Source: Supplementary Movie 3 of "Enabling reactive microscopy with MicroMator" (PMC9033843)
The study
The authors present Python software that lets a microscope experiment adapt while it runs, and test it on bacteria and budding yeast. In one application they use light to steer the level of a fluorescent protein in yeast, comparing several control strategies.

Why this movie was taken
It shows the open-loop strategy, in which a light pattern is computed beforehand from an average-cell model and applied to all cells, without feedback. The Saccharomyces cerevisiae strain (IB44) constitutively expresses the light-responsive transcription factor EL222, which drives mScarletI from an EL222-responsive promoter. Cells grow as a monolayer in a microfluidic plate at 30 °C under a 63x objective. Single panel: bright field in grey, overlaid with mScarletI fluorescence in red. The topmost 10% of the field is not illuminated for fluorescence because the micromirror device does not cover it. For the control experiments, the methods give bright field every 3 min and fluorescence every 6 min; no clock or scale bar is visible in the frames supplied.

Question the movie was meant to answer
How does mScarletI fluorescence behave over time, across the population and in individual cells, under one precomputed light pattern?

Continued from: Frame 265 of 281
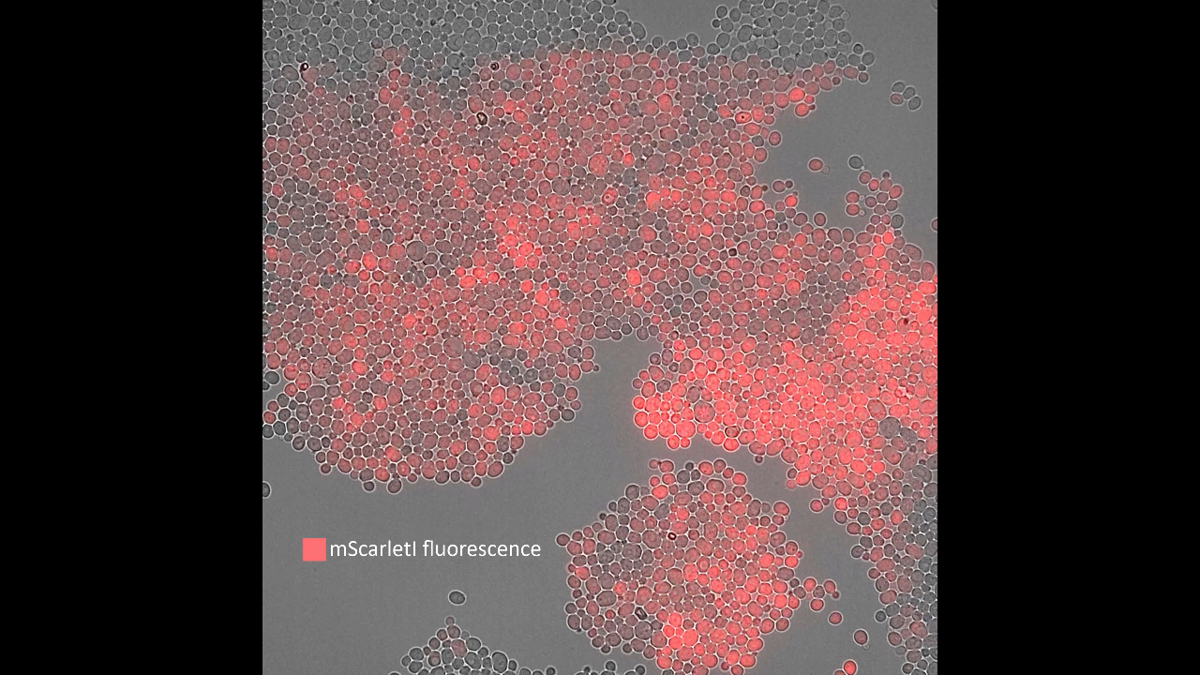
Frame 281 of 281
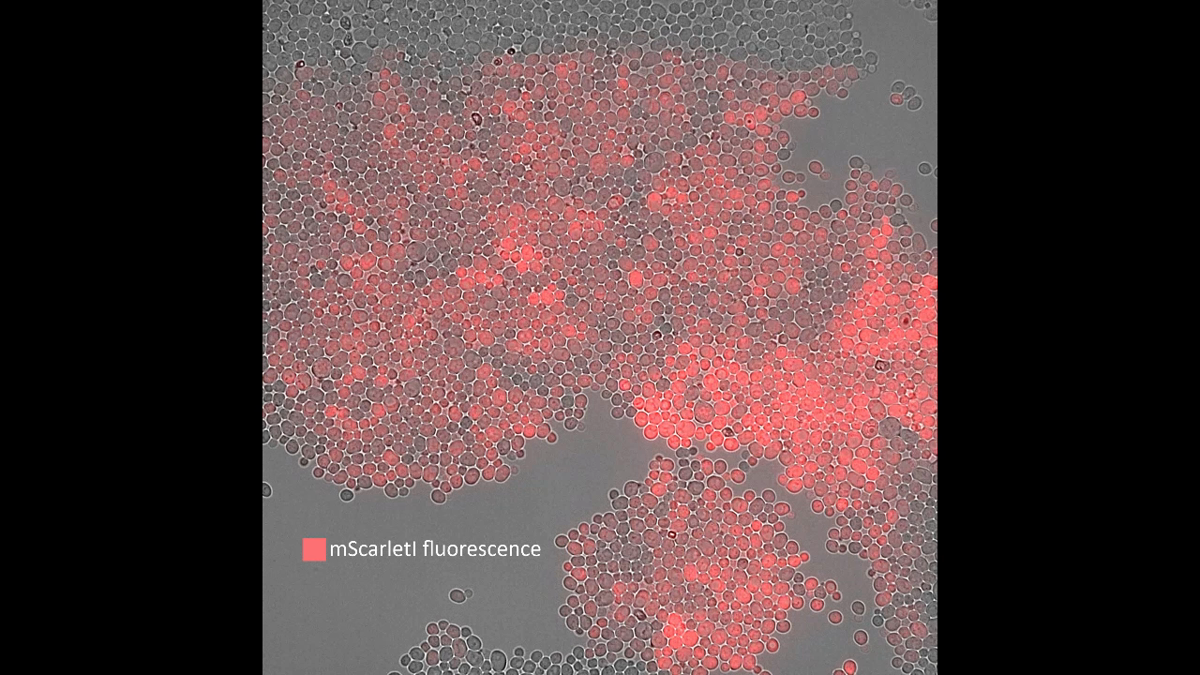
Reporter synthesis and growth remain close to balance. mScarletI per cell holds nearly steady through the left, upper central and rightmost parts of the sheet while cells keep budding, and the strongest families of the rightmost and lowest colonies stay bright. Continued expression must be offsetting dilution, although display saturation could mask changes in the brightest cells.

Expansion fills the notch between the left mass and the rightmost colony's former small neighbour. Weakly expressing cells are pushed into it alongside bright ones, yet the boundary between them stays sharp. Contact therefore does not even out expression, as expected for an intracellular protein. The weak sector beside the rightmost bright family also persists. More right-edge cells become positive, and near the bottom edge a long-dark lone cell enlarges its bud and turns faintly positive, so even very late cells can respond, and low reporter again does not mean arrested growth.

The shared light pattern thus moved much of the illuminated population up and down together, but left a wide, partly family-structured spread. Inherited differences in EL222 or promoter output, growth rate and local light delivery could all contribute, and open-loop control corrects none of them.

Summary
Constitutive EL222 is activated by light and switches on mScarletI. From other work, EL222 reverts quickly in the dark, whereas mScarletI appears after a delay (maturation half-time about 31 min in yeast [PMC8938947]) and is then lost mainly through growth. Reporter level therefore reflects a balance between synthesis and dilution. No clock is visible. At one frame per 3 min, the lowest colony's area would double about every 33 frames, or 100 min, which is plausible for yeast, but the interval is an inference.

Founder clusters were dark at frame 48, and a few cells were faintly positive by 65, before the stimulation caption; leak, or light beginning before the caption, could explain this. The movie is held on one image from 68 to 103. Most illuminated colonies lit up by 133, peaked near 142, dimmed to a trough near 172, and rose again to a higher level near 208. They then lost about a tenth by 231 and held roughly steady to 281. Cells proliferated into a nearly continuous sheet throughout, so the dimming probably reflects mainly dilution after promoter activity eased. Cells of the upper colonies within the strip grew but stayed dark, while relatives below the light boundary expressed mScarletI.

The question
The movie answers it partly. Under one precomputed pattern, much of the illuminated population rose, dipped, rose again, eased slightly and then levelled off together. Individual cells and families diverged widely: within the rightmost colony, strong expressers bordered weak ones from 133 to 281, and the lowest colony went from nearly equal halves at 133 to about a twofold difference by 207. Shared input thus gave shared timing without uniform levels. The movie shows neither the light pattern, the target, nor numerical intensities, and the display saturates in the brightest cells. It therefore cannot show how well the target was followed, or whether feedback would have done better. Uneven light across the field could add to the spread.

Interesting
1. Expression runs in families. A weak sector beside the rightmost colony's large cell persists to 281, next to a bright family. This could mean inherited EL222 dose, reporter copy number or promoter state. I am confident of the pattern, not the cause. Lineage tracking with tagged EL222, copy-number measurement and a second, light-independent reporter would separate these.

2. Some large, probably old cells behave differently from their neighbours. The rightmost colony's stays weak, and its small neighbour's gains signal mainly after 231. The far-left group loses little in the first dip while barely dividing, and joins the second rise late. Two in the upper central mass fade after about 231 although they do not expand, so dilution is not the only loss. Age, vacuole size, bleaching or failing health may matter. Confidence is low because such cells are few. Bud-scar staining and single-cell growth rates, combined with reporter levels, would test it.

3. Late responders appear at the field's edges. The right-edge group lights cell by cell from about 205, before it touches bright neighbours near 231, and part of the bottom-edge group follows from about 240. Mixing cannot explain the first of these. They may have grown into the illuminated area, or respond slowly. Confidence is moderate. Mapping the delivered light and tracking cells across the boundary would distinguish the two.

